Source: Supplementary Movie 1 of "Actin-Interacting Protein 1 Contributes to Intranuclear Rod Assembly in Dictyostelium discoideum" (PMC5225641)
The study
The authors use Dictyostelium amoebae to examine rods, aggregates of actin and cofilin already known from earlier work on stressed cells. They ask how rods assemble, what they are made of and how they come apart, using live imaging, antibody labelling, mutants and photobleaching.

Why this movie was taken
It is the basic live recording of cells under the stress treatment. The cells express GFP-cofilin (green), which reports where the actin-binding protein cofilin is; there is no separate marker for actin, the nucleus or the membrane. The stress is 5% DMSO in the medium. Live recordings were started about 5 min before DMSO was added, according to the methods; the frames seen do not mark the moment of addition. Single panel, laser scanning confocal microscopy. The printed clock runs from 00:00 to 64:08, read as min:s, which fits about 8 s between frames. No scale bar is visible.

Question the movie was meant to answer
Does the distribution of GFP-cofilin in the cell change during DMSO treatment, and if so how, where and when?

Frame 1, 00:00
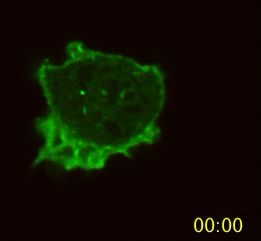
This Dictyostelium amoeba is keeping its actin cytoskeleton in turnover at the cell edge, and GFP-cofilin shows where the turnover machinery is concentrated. Known from other work, cofilin binds ageing, ADP-loaded actin filaments, severs them and speeds their disassembly, so monomers can be reused for new protrusions; it therefore gathers where filaments are plentiful and short-lived. The experiment asks what happens to this cofilin pool when 5% DMSO stresses the cell, a condition under which actin and cofilin can be locked into stable rods.

By the methods' timing the cell is probably still unstressed. Cofilin lines the whole cortex and is strongest in a ruffled region along one side, where folded protrusions enclose dark spaces, probably ruffles or macropinocytic cups closing around medium. Smaller projections elsewhere on the edge are also enriched. The cytoplasm holds a weaker, diffuse pool, excluded from some dark areas that are probably vacuoles; the nucleus cannot be identified with confidence.

A few small foci already sit deep in the cell, one bright and others faint and slightly elongated. They may be actin patches on endosomes, or small pre-existing cofilin assemblies; one frame cannot decide. No long rod or bundle is present, which sets the baseline.

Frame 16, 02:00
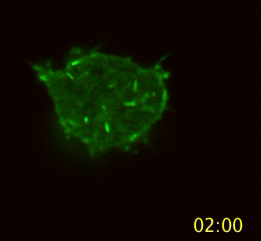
The cell is assembling GFP-cofilin into compact, rod-like bodies, the kind of change expected under DMSO. My earlier reading of the cell as unstressed therefore probably applies only to the very start, if at all; the printed clock may begin near DMSO addition.

Short rods appear both just inside the cortex and deep in the cytoplasm from about 00:30 and stay sharp to 02:00, while the diffuse cytoplasmic pool rises by roughly a third.

The fate of the ruffles is less certain. Their folds are lost within about 25 s, and the region then blurs into a halo that fades outside the sharp cell edge, while the whole outline narrows by about a seventh and thin strands, probably retraction fibres or filopodia, come into view. This fits the imaged plane sinking toward the substrate, leaving the ruffles above it, at least as well as ruffle withdrawal. The brighter cytoplasm and weaker cortical line could share that cause.

Cofilin released from cortical actin could feed the rods, but actin is unlabelled and direct transfer is not shown. The deeper rods change position and angle, suggesting they are not firmly anchored.

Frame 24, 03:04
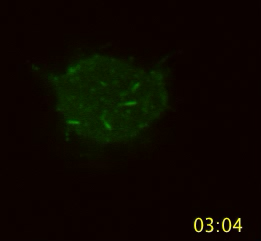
The cell is now keeping a small set of compact GFP-cofilin rods. Four prominent rods persist as straight, stiff-looking bodies of broadly similar length. Some swing through large angles while another barely moves, probably because they drift in the cytoplasm with differing degrees of tethering or crowding.

Not every assembly can be followed: two rods beneath the cortex vanish by 02:24, through dissolution or by leaving the focal plane. A bright dot approaches a faint rod at the opposite edge, then only one clear rod remains. The dot may be a rod seen end-on that tipped over, or the two may have joined.

The cortical line becomes patchy and the outline narrows by another tenth, leaving thin, beaded strands, probably retraction fibres held on the substrate. A section sinking toward the cell's underside would give the same picture, so loss of cortical cofilin is not established. After 02:40 rods, cytoplasm and edge all dim together, so focus drift or bleaching is likelier than rod disassembly.

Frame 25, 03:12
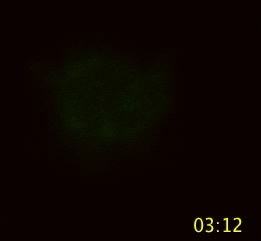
The cell has most likely kept its cofilin rods through this 8 s step, even though almost all GFP-cofilin signal is lost. Four blurred patches remain where the four prominent rods lay at 03:04, while the enriched patch at the edge, the cell outline and one outlying strand also keep their places. If the rods had dissolved, the released cofilin should have brightened the cytoplasm; instead rods, cytoplasm and edge fade together. This fits loss of focus or of detected light, and it strengthens the earlier reading that the dimming after 02:40 was not disassembly. Bleaching alone would not explain the blur.

A disturbance during liquid addition could have shifted the focus, but nothing here marks that moment. If DMSO went in only now, the rods would predate it, so their link to the stress remains an inference. Rod length, orientation and any cortical change cannot be judged until the signal returns.

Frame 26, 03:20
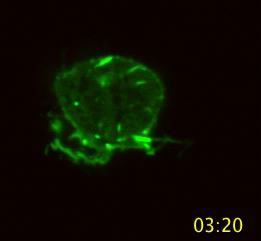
The cell holds GFP-cofilin in many compact assemblies alongside a cofilin-lined cortex, so the signal lost at 03:12 had not been destroyed. Its sharp return within 8 s, too fast for bleaching recovery or synthesis, supports a loss of focus or detection.

Two thick, bright rods lie against or just beneath the cortex, one near the base of a thin strand, probably a retraction fibre. Shorter rods and dots sit in the cytoplasm; some dots may be rods seen end-on. A folded, cofilin-lined protrusion encloses dark space on the same side of the cell as the ruffles at 00:00, so some peripheral actin probably persists.

The outline is about a sixth wider than at 03:04 and the rod layout differs, most simply because focus has returned to a higher level of the same cell. The extra rods therefore cannot be counted as assembled in 8 s. The thin, nearly continuous cortical line confirms that the patchy edge at 03:04 was largely an effect of the plane, and suggests that the ruffled side had mostly gone out of view rather than been dismantled. A pause in recording remains possible.

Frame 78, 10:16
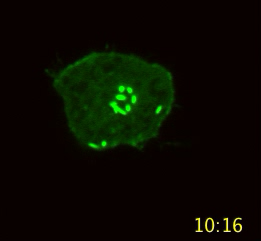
The cell is concentrating GFP-cofilin into two sets of assemblies, one along the cortex and one in a compact interior group. The folded protrusion narrows and is absorbed into a smoother outline by 06:48, consistent with reduced protrusive actin. By then bright rods line the cortex. They then shrink largely in place, and by 10:16 only a few short ones remain, through dissolution, inward movement or slow focus drift.

From about 05:04 the interior rods move away from the ruffled side as a loose group, which brightens and becomes compact. The group shifts across the cell, reaching near the cortex at 09:04 and returning centrally, which suggests shared confinement. Around 08:00 and 09:04 the rods border a rounded area slightly brighter than the cytoplasm. Nuclear actin-cofilin rods were first described in DMSO-treated *Dictyostelium* [PMC8635511], so these probably lie inside or around a mobile nucleus, although a moving vesicle-rich region or out-of-focus light could look similar.

Long, branched rods at 10:08 become a ring of dots and stubs at 10:16, within 8 s. The dots are therefore most likely rods cut across as the group turns, not rods that shortened.

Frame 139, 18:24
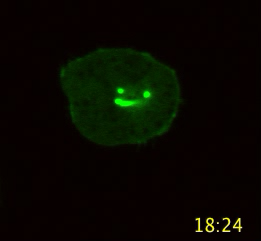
The cell is holding its interior GFP-cofilin rods as one group while the peripheral set is lost. The last edge rods shrink to dots by about 11:00 and are absent by 11:36. They stay absent after 13:28, when the cell outline widens within a step and focus has evidently returned to a broader level, so dissolution or inward movement is likelier than mere loss from view.

The same focus step turns the cluster of dots at 13:12 into long rods at 13:28, so those rods did not grow in between. From 14:24, however, rods look about half as thick again as before 10:00, and they lie side by side and touch by 17:04. Lateral joining or continued growth would explain this, though display saturation exaggerates thickness and overlap could mimic joining.

The cytoplasm dims by roughly a quarter between 12:40 and 14:24. Recruitment into rods could contribute, but the focus step and bleaching fall in the same period.

At 18:24 two dots and one tapering rod remain in view. Without a matching cytoplasmic rise, the others have more likely tilted or left the plane than dissolved. The group never spreads beyond about two-fifths of the cell's width, which fits confinement at or in the nucleus. The smoother, rounder edge suggests little protrusion, yet a thin cofilin-lined cortex persists.

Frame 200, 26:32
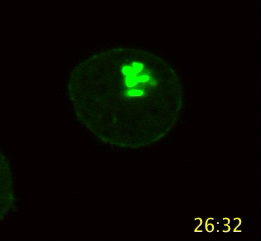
The cell is holding its GFP-cofilin rods as one mobile, turning bundle while its soluble cofilin pool runs down. Rods out of view at 18:24 were probably tilted rather than dissolved: by 21:04 three long, straight rods form a triangle with two dots beside it. The bundle shows only a compact clump in section at 22:24, opens again, swings close to the opposite cortex at 25:12 and by 26:32 is a cluster of thick, stubby profiles, some perhaps foreshortened.

The rods frame a rounded area slightly brighter than the cytoplasm at 19:44 and 21:04. At 20:16–20:32 a thin, curved cofilin line also arches over the gap between rod ends, closing off a dark pocket. A membrane stretched over the rods, such as the nuclear envelope, would give this shape, although a thin bent rod or a neighbouring vesicle could too.

The cytoplasm dims most between about 19:30 and 21:04, from roughly 30 to 22 grey levels, while large bright rods come into view, consistent with continued recruitment; bleaching could contribute. The visible part of a neighbouring cell is of similar brightness and cannot separate these. The cell rounds up and keeps a thin cofilin cortex, so some cortical actin probably persists without visible protrusion.

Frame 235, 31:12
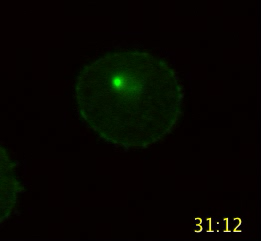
The cell has most likely kept its rod bundle, which rotates and then largely leaves the imaged plane rather than dissolving. The rods stay together as the group shifts toward the cortex, and by 28:08 they form a fan converging at one end. By 28:48 the same group shows rounded profiles, probably thick rods turning end-on, beside one fading rod. Only a blob with haze remains at 30:24, and a small dot with a broader glow at 31:12.

Disassembly on that scale should release much GFP-cofilin, yet the cytoplasm barely brightens, and the haze fits rods lying above or below. The narrower cell outline at 31:12 also fits a changed plane, although rounding could contribute. Partial disassembly remains possible until the rods return to view.

A weak cofilin patch near the cortex at 28:48 and 29:36 is gone by 30:24; it may be brief local actin turnover. The persistent, now beaded cortical line suggests that not all cofilin is locked into rods.

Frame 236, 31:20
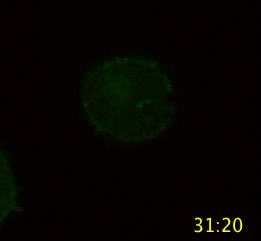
The cell has most likely kept its rods just outside the imaged plane. The last bright dot is replaced within 8 s by a broad, faint glow in almost the same place, as expected from rods lying above or below. Dissolution on that scale should have raised the soluble GFP-cofilin, yet the cytoplasm stays dim. The cell outline is also about a tenth narrower and the neighbour's edge has a different shape, so the focus probably jumped, as it seemed to at 03:12, rather than the cell shrinking.

The cell's cortex stays in view as a thin cofilin line with several discrete puncta, probably small sites of remaining actin turnover. At one side the outline dips inward, and a weak cofilin-lined curve ending in a small focus runs from near the dip into the cell. It may be a surface fold or endocytic cup newly exposed by the plane change; it is far too faint to be one of the thick rods seen earlier. Whether the rods are intact must wait for their return.

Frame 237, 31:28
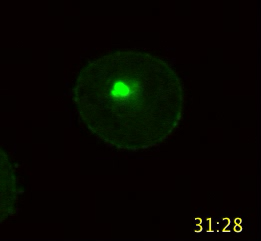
The cell has kept its cofilin rods: a thick, intensely bright clump of GFP-cofilin is back in view 8 s after only a faint glow was visible, in almost the same place as that glow. Building such a mass from the already dim soluble pool in one step is implausible, so the clump was almost certainly lying above or below the plane. The cell outline is also about a sixth wider and the neighbour's edge has changed, which fits a focus jump to a broader level of the cell rather than swelling. This makes the partial disassembly I left open at 31:12 unlikely.

The clump is too bright to resolve into rods; it is probably several packed together or seen end-on, with the haze beside it coming from others out of focus. The cortex remains a thin cofilin line with a few puncta, without visible protrusions. The inward dip and its faint curve are absent, so they probably belonged to the other plane.

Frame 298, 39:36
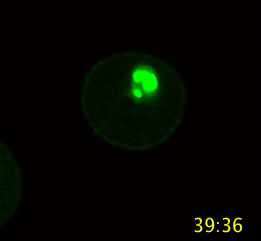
The cell keeps its cofilin rods as a tumbling, probably interconnected framework. Two separate rods in section at 32:48 give way to a wedge of converging rods at 34:08. A similar wedge with side prongs has turned and moved near the opposite cortex by 35:28, which suggests that the rods are joined or tightly confined together; much of the changing shape could be one stable framework cut at different angles. Nor does it settle later: between 38:16 and 39:36 the thick clump with its separate dot opens into an elongated, branched profile, fades as it leaves the plane and returns, so their similar look at those two times marks a recurring view, not a pause.

At 34:32–34:56 a thin curved cofilin line bows away from the rods around a darker gap, much like the arc at 20:32. This again fits a boundary such as the nuclear envelope lifted off the rods, without proving it. The glow around the clump at 39:36 could be out-of-focus rods.

The cytoplasm and cortex dim further, consistent with slow recruitment plus bleaching. A cortical cofilin patch appears at about 35:40 and fades by 38:16, perhaps residual actin turnover. The neighbouring cell shows a bright, rod-like spot for one frame at 36:40, so this is probably not peculiar to one cell.

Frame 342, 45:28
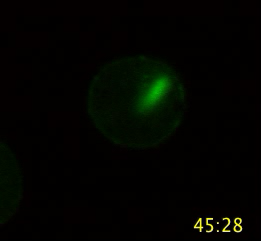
The cell keeps its cofilin rods as a coherent framework that moves inward, rocks and then largely leaves the imaged plane. By 41:36 the clump has moved away from the cortex and opened into a bent shape.

The separate dot was probably a tilted rod, because a straight rod occupies the same side of the clump by about 40:56, too soon and with too depleted a soluble pool to need new growth. Between 42:08 and 44:32 this rod rocks through roughly 30 to 45 degrees and back, twice, while staying beside the clump, whose prongs turn too. This strengthens the case for linked or jointly confined rods. Cytoplasmic flow or turning of the nucleus could drive the rocking, but neither is labelled.

The neighbouring cell shows bright rods at 40:00–40:16 and again at 40:40–40:56. They come and go within seconds, so they too are probably turning through the plane, and rod formation is not peculiar to one cell.

At 45:28 one blurred, dimmer rod remains, nearer the cortex. Without brighter cytoplasm, tilt or focus change explains this better than dissolution. The thin cortical cofilin line persists.

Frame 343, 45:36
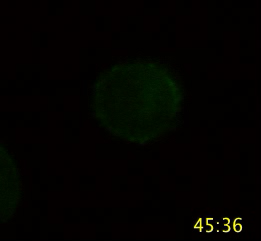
The cell has most likely kept its cofilin rods, which now lie just outside the imaged plane. Within 8 s the bright, already blurred rod is replaced by a broad, very faint glow on the same side of the cell, with no bar shape left. Dissolving so thick an assembly this quickly should have flooded the cell with soluble GFP-cofilin, yet the cytoplasm stays about as dim as before.

The cell's outline is about a tenth narrower around nearly the same centre, and the neighbour's visible edge shrinks slightly too. A shift in focus toward a narrower level of both cells explains this better than sudden shrinkage, and it repeats the pattern of 31:20, when the rods returned one frame later.

The cofilin-lined cortex looks broader and patchier, as expected where the section cuts the curved surface obliquely. Its brighter patches and small pointed bulge therefore do not establish new actin activity. Whether the rods are intact must again wait for their return.

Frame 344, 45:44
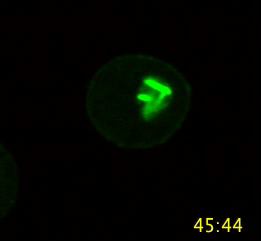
The cell has kept its cofilin rods. Within 8 s, sharply defined, very bright assemblies are back where 45:36 showed only a broad glow, too much GFP-cofilin to have come from so depleted a soluble pool. As at 31:28, the cell's outline widens, here by nearly a fifth, which fits focus returning to a broader level of the cell rather than swelling. The single dim rod at 45:28 therefore most likely reflected the plane or tilt, not rod loss.

A long, straight rod now meets a fainter, broadening arm at its cortex-facing end, and a shorter rod lies between them. The faint arm probably slopes out of the plane. This V shape supports a framework of rods touching or joined at their ends, although overlap in depth could mimic a junction. Weak signal between the rods could be nucleoplasmic cofilin or out-of-focus rod light.

The cytoplasm stays dim and the cortex keeps a thin, smooth cofilin line without visible protrusions.

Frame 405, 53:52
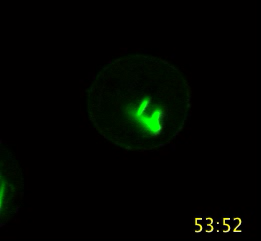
The cell keeps its cofilin rods as one tumbling framework, with no sign of disassembly. Long rods converge into a closed, triangle-like figure at 48:24, appear as a thick clump with separate short pieces at 49:52 and 51:12, then form a similar narrow wedge at 52:32. Recovery of this geometry after such different profiles fits linked or jointly confined rods cut at changing angles. The group also crosses the cell, nearly reaching another stretch of cortex at 52:32 before shifting slightly inward, yet its greatest span stays near two-fifths of the cell's width, as it has since about 14:00. So steady a limit points to a bounded space or a fixed framework.

The neighbouring cell's bright rods come back into view at 47:36–48:00 and 52:00–53:52, again entering and leaving within seconds to minutes, so their assembly time is unknown. Its cytoplasm has dimmed in step with this cell's, which fits shared bleaching, recruitment in both cells, or both.

A cortical cofilin patch seen from about 49:00 to 51:12 is much weaker by 52:32, possibly residual actin turnover in an otherwise quiet, rounded cortex.

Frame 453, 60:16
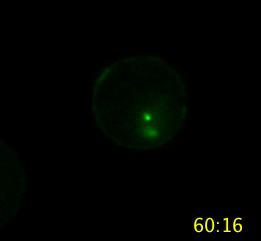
The cell most likely still holds its cofilin rods as one framework, which keeps turning and repeatedly leaves the imaged plane. Three separate profiles at 54:56 give way to a thick clump beside a rod, then a branched figure at 57:04, and only two short pieces at 58:08. They fade to a haze at 58:32, a long rod on a bar-like base appears at 58:40, only one blurred spot is left at 58:48, and the rod is back at 58:56. The cell outline narrows by about a seventh at 58:48 and widens again with the rods, so focus is shifting, not rods dissolving and regrowing from so depleted a soluble pool. The long rod with its knobbed base persists at 59:12.

At 60:16 the base is again a blur in nearly the same place, with one dot close by and faint haze where the long rod lay. Loss of focus is the best explanation, though partial disassembly cannot yet be excluded. The neighbour's rods also leave view.

A cofilin-rich stretch of cortex emerges from about 58:16, is plain at 59:12 and persists at 60:16, at more than twice the level of the rest. It may be renewed local actin turnover, but an oblique cut through the cortex could contribute. No protrusion forms there.

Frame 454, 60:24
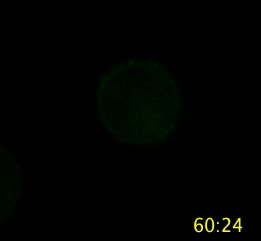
The cell most likely still holds its cofilin rods, which now lie wholly outside the imaged plane. Within 8 s the bright dot and its blurred partner give way to a broad, very faint glow on the same side of the cell. Sudden dissolution should have flooded the cytoplasm with GFP-cofilin, yet it stays about as dim as before. The outline is also about a tenth narrower around nearly the same centre, and the neighbour's edge draws back slightly. As at 31:20 and 45:36, a focus shift explains this better than shrinkage or disassembly, although only the rods' return can confirm it.

The cofilin-rich stretch of cortex fades into a weak, patchy line, with a few faint puncta elsewhere. The obliquely cut cortex I suggested at 60:16 should have broadened further in a narrower section, so the stretch was more likely a real local enrichment at the other level; whether it persists there is unknown.

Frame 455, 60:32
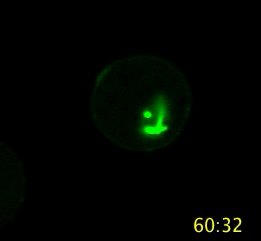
The cell has kept its cofilin rods, and the partial disassembly I left open at 60:16 now looks unlikely. Within 8 s a thick, very bright bar, a rod rising from it and a separate dot replace the faint glow on the same side of the cell, too much GFP-cofilin to assemble from so dim a soluble pool. The outline widens by nearly a fifth and the neighbour's edge moves outward, so focus has most likely returned to a broader level of both cells, as at 31:28 and 45:44.

The rod stands on the bar much like the long rod on its knobbed base at 59:12. It blurs away from the bar, probably sloping out of the plane, while the dot may be another rod seen end-on. This fits a joined framework, though overlap in depth could mimic the junction.

The cofilin-rich stretch of cortex is back as a narrow crescent, supporting a lasting local enrichment, perhaps persistent actin turnover, without visible protrusion.

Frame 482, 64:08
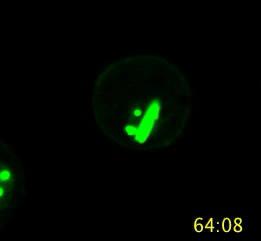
The cell ends the recording with its cofilin rods intact, held as one framework that turns as a unit. The thick rod, the stub at its base and the separate dot keep their arrangement while the group tilts by roughly 20 degrees and shifts slightly across the cell, most visibly after 63:28. This is strong support for linked or jointly confined rods, perhaps within the unlabelled nucleus.

The thick rod gives way to the bar and blurred rod at 62:00–62:40, almost exactly as at 60:32, then returns by 62:56. At 63:12 everything blurs to a faint fan, and the sharp rod is back 8 s later. Such reversals point to alternating depth, not growth. The rod's ragged base at 61:04 and 61:44 suggests several rods packed side by side, so the bar at 60:32 was probably a cut through this base and the stub, not one rod carrying another.

The cortical crescent weakens from about 2.5 to 1.6 times the level of the remaining cortex but is still there, so its actin turnover, if that is the cause, is probably subsiding. It is missing at 62:56–63:12, when the plane shifts. The neighbour's rods reappear by 63:28. With dim cytoplasm and no protrusions, neither cell shows signs of recovery.

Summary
Cofilin normally binds ageing actin filaments and speeds their turnover; in this cell, GFP-cofilin ends up in lasting rods. At 00:00 cofilin lines a ruffled cortex, with only small foci inside. From about 00:30 short rods appear beneath the cortex and deeper in the cell. The ruffles also leave view, but largely because focus sinks: a folded protrusion is back on the same side at 03:20, and is absorbed into a smoother outline by 06:48. Peripheral rods line the cortex at 06:48, then shrink and are gone by 11:36, and they stay absent after focus returns at 13:28. The interior rods form one group from about 05:04. They look about half as thick again after 14:24, and the cytoplasm dims to about a quarter of its early level by the end, suggesting growth from the soluble pool; bleaching probably contributes. The cell rounds up and keeps only a thin cofilin cortex. Brief rod losses at 31:20, 45:36, 58:48, 60:24 and 63:12 reverse within one frame and are most likely focus shifts. The rods tumble as a group and remain intact at 64:08, with no sign of recovery.

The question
Yes: the movie clearly shows GFP-cofilin gathering into bright rods. Comparing 00:00 with 10:16 shows cortical enrichment giving way to interior and peripheral rods; 31:28, 45:44 and 64:08 show a dominant interior assembly, dim cytoplasm and faint cortex. Rods first become clear by about 00:30–01:00. A neighbouring cell also shows rods, in brief views from 36:40.

The movie answers the link to DMSO only partly. Addition is unmarked and there is no untreated control. If DMSO entered about 5 min into the clock, early rods would predate it; in neurons, overexpressed fluorescent cofilin and imaging light can themselves induce rods [PMC3877059]. A single drifting plane and saturated rods prevent a budget of cofilin between cortex, cytoplasm and rods. Actin content and nuclear location cannot be judged.

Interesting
First, peripheral rods shrink away by 11:36 while interior rods persist and thicken. Interior rods may outcompete peripheral ones for cofilin, or the peripheral rods may move inward. Confidence is moderate for the loss, since refocusing did not bring them back, and low for the cause. Fast volume imaging with photoconvertible cofilin would follow their material.

Second, the rods behave as one mobile framework: it crosses the cell, arrangements recur between 48:24 and 52:32, the group tilts together from 63:28 to 64:08, and from about 14:00 its span stays within about two-fifths of the cell's width. Thin curved cofilin lines bowing around it at 20:32 and 34:40 look like a bounding membrane. Nuclear rods are known in DMSO-treated *Dictyostelium* [PMC8635511], so a turning nucleus is the leading explanation. Confidence is high for coordinated movement, moderate for the nucleus. Nuclear envelope and chromatin markers, with three-dimensional imaging, would test it.

Third, a thin cofilin cortex survives, with local patches lasting about two to three minutes at 35:40 and 49:00, and a crescent that emerges from 58:16 and is weaker but present at 64:08. Some cortical actin may still turn over while rods dominate. Confidence is moderate for the enrichment, low for turnover. An actin marker, cortical photobleaching and latrunculin would test it.

